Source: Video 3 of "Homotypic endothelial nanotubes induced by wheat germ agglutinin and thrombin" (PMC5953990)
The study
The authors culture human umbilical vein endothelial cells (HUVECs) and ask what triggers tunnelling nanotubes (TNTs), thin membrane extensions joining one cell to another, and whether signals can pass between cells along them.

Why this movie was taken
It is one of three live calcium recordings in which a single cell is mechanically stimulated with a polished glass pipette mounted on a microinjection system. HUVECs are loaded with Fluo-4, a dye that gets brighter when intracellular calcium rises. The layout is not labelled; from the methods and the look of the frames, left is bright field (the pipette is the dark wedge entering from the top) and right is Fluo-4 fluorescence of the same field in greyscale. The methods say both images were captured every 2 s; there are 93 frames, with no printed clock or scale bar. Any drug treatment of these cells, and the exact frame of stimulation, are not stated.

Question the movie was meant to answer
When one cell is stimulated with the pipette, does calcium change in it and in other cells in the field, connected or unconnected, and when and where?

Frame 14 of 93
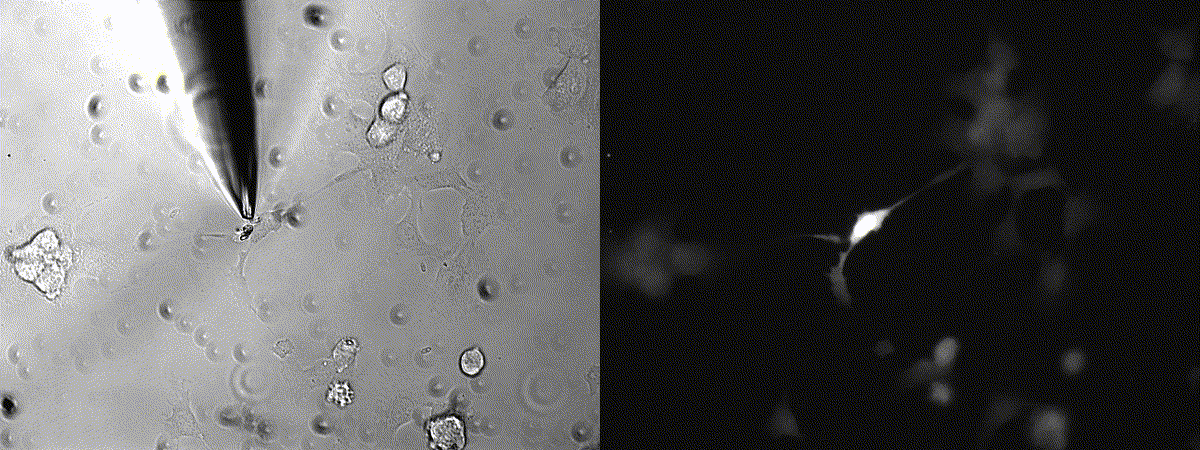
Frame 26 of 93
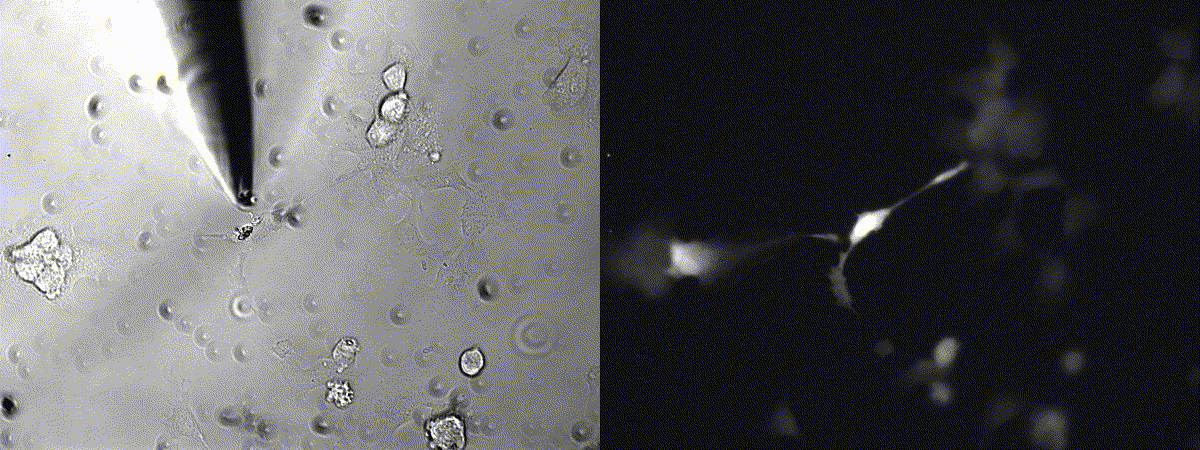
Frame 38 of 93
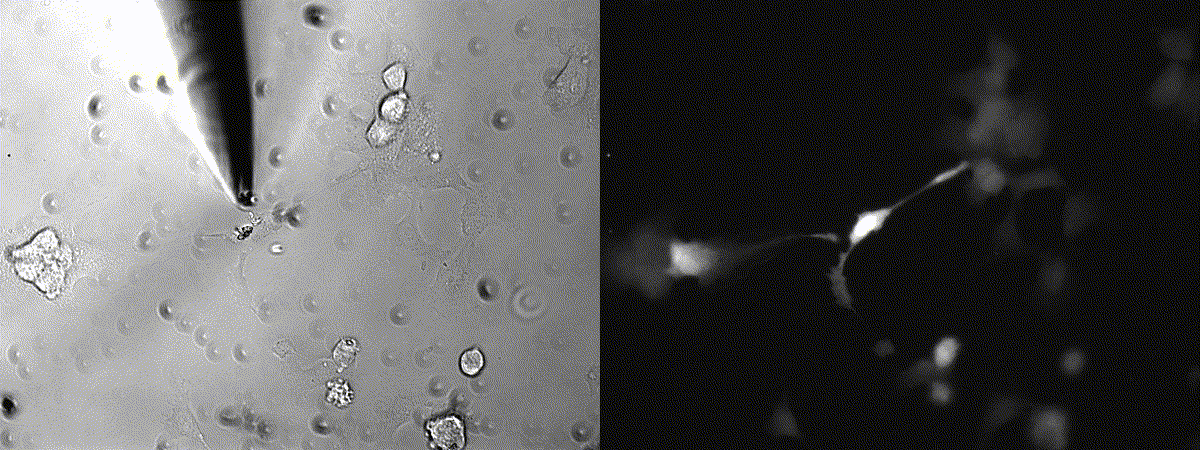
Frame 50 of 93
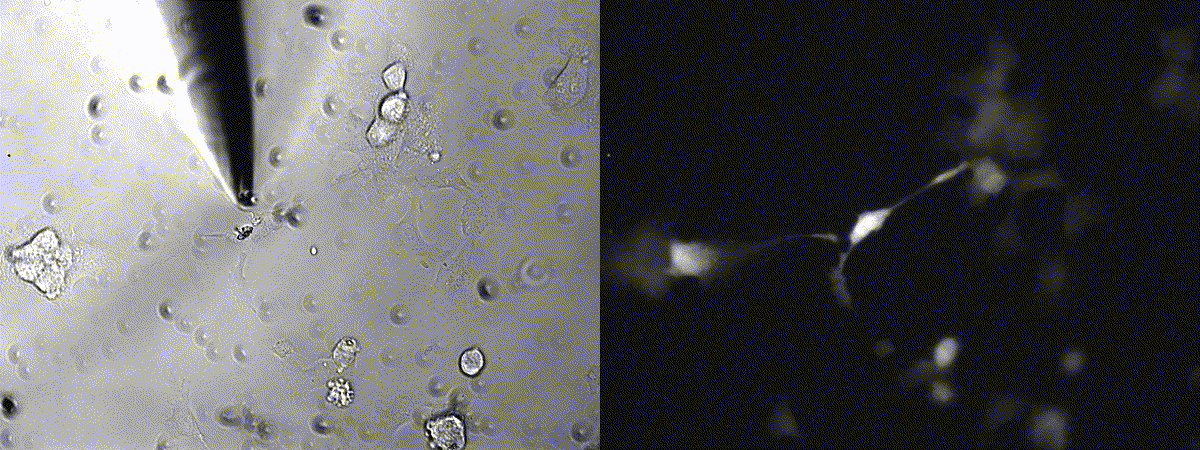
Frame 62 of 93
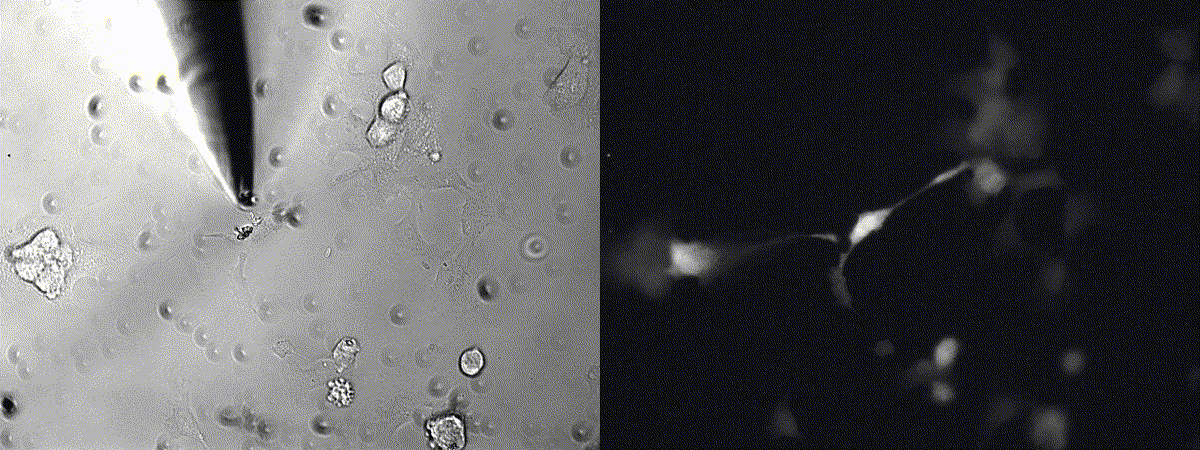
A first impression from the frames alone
The left thread behaves as a compartment separate from the target: it lights up with it but does not fade with it. Seen: the thread's near end is bright as early as the target body, a dark gap separates them from the poke onward, and the near end stays bright while the target's body and lower process fade. The left-hand responder holds nearly level over the same period. Inference: the apparent target-to-neighbour bridge may be the responder's own process, stimulated or partly severed by the pipette. The largest apparent intercellular transfer would then be propagation within one cell from a poked process to its body. Alternatively, the poke cut a formerly continuous bridge after the signal had entered it. This matters because it changes which responses count as intercellular.

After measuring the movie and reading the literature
Poked thread behaves as the neighbour cell's arm
In one recording, a pipette hit the spot where a thin thread met an endothelial cell; the thread came away from that cell and its calcium then followed the distant neighbour, so this apparent cell-to-cell signal may be calcium entering an injured process and running along it to its own cell body, although a bridge torn by the poke would look much the same.

One test is missing: nothing here shows whether thread and target shared cytoplasm before the poke. One test came out mixed: decay does not assign ownership in Video 1. The claim is limited to one thread in one movie.

What is seen. For 12 frames the thread touches the target: bright field shows contact and the dim Fluo-4 ridge reaches the body without a dip. At frame 13 the pipette lands on that junction, the near end is pushed down about 5 px, debris appears and a gap opens. A faint link fades and the tip retreats about 7.6 px. The debris does not explain the gap, which partly lies clear of it and keeps dimming while the debris stays still.

Both sides light up together. Calcium in the thread is highest at its poked end, and a front runs to the responder by frame 20 with at most one frame of change over any 12 px. Then the sides part: unsaturated target regions fall to 0.62-0.68, the thread stays at 0.98-1.03 and the responder at 0.88-0.95. Saturation, drift, bleaching and the lamp dip do not produce this.

Three other routes into a second cell were measured with the same code. All three pause: the right arm of the same movie by 11-20 frames depending on threshold, Video 2 by 7-11, Video 1 from about 34 to 44-48. Decay is weaker: the connecting part follows the poked cell in two of three, narrowly in Video 2; in Video 1 the tube (0.53) matches neither cell (0.90; 0.70-0.79). Also against a single compartment, fold rise is higher near the thread tip, and the thread is thickest beside the target.

What is inferred. After the poke, thread and responder act as one compartment (about 80%). Prior ownership by the responder is likelier than not (about 55%), but an open bridge torn in the act would look much the same (about 35%), and a boundary exactly at the poke would show no pause.

The source paper already calls Video 3 a case of cell damage, and its Fig. 7 shows Video 1, so its main claim is untouched. The supplement's figures could not be displayed. The nearest opened paper, PMC3310865, describes delayed transfer and shared recovery; what is left is a single case of the opposite pattern after a poke on the junction. A membrane label or dye bleaching beforehand would decide.

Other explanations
R1. Open bridge between target and responder, torn as or after calcium entered. Same gap, retreat, fading link and later pairing; an open tube need not pause. Against: 3 of 3 comparison routes pause, but none is known to be open-ended. About 35%; not excluded.

R2. Masking by the debris clump. Against: the gap reaches y 240, where bright field is clear (145-182) and fluorescence is 5-10 at x 242-246; the clump shifts at most 0.2 px after frame 17 while the gap dims and the tip retreats. About 5%.

R3. Diffusible factor. For: an unconnected lower cell rises 1.5-1.7x over frames 28-40. Against for the left cell: an ordered front starts at the poke and runs along the thread. About 5%.

R4. Saturation, lamp or display. Against: the split is in unsaturated regions and non-responders are stable. Below 2%.

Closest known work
Nearest opened: PMC3310865 (passages), ARPE-19 TNTs poked with a micromanipulator: calcium crosses the stimulated cell, then the TNT, then the connected cell after 13.5 s, and all three recover simultaneously. Same experiment type; the left thread here has no pause and parts from the target. Left as new: one instance of a poke on the junction itself with that split.

PMC5953990 (opened, source): same movie, 'cell damage' caveat only.
PMC3469499 (passages): astrocyte-neuron TNTs, mechanical stimulation, Cx43 at the contact; no severed process in the passages read.
PMC3531288 (passages): HUVEC chains, mechano-stimulated calcium waves modelled with gap junctions; no thread ownership.
PMC8851476 (passages): rupture or ablation of pericyte nanotubes uncouples cells; there the break is the disease or experiment.
PMC5651011 (passages): review of open-ended versus gap-junction-ended TNTs.
PMC6341166: search result only; asks whether TNTs are truly open-ended.
PMC5035603 and PMC3077701: calcium within TNTs, could not be opened.

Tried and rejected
Pre-poke gap: not found. Clump masking: rejected on geometry and on a static clump with a moving tip. Bleaching and lamp: rejected by non-responders; the frame 20 dip is real. Fold change as owner test: inconclusive and partly against (8-13x near tip, 5-8x beyond). Saturated body decay: replaced by unsaturated parts. Decay as a general owner test: dropped, because Video 1's tube matches neither cell. Video 1 as a simple target-to-tube-to-cell control: rejected, because its tube half-rises at frames 30-33 in the middle and lower part and 35-37 nearer the poked cell, with a pause on that side too.

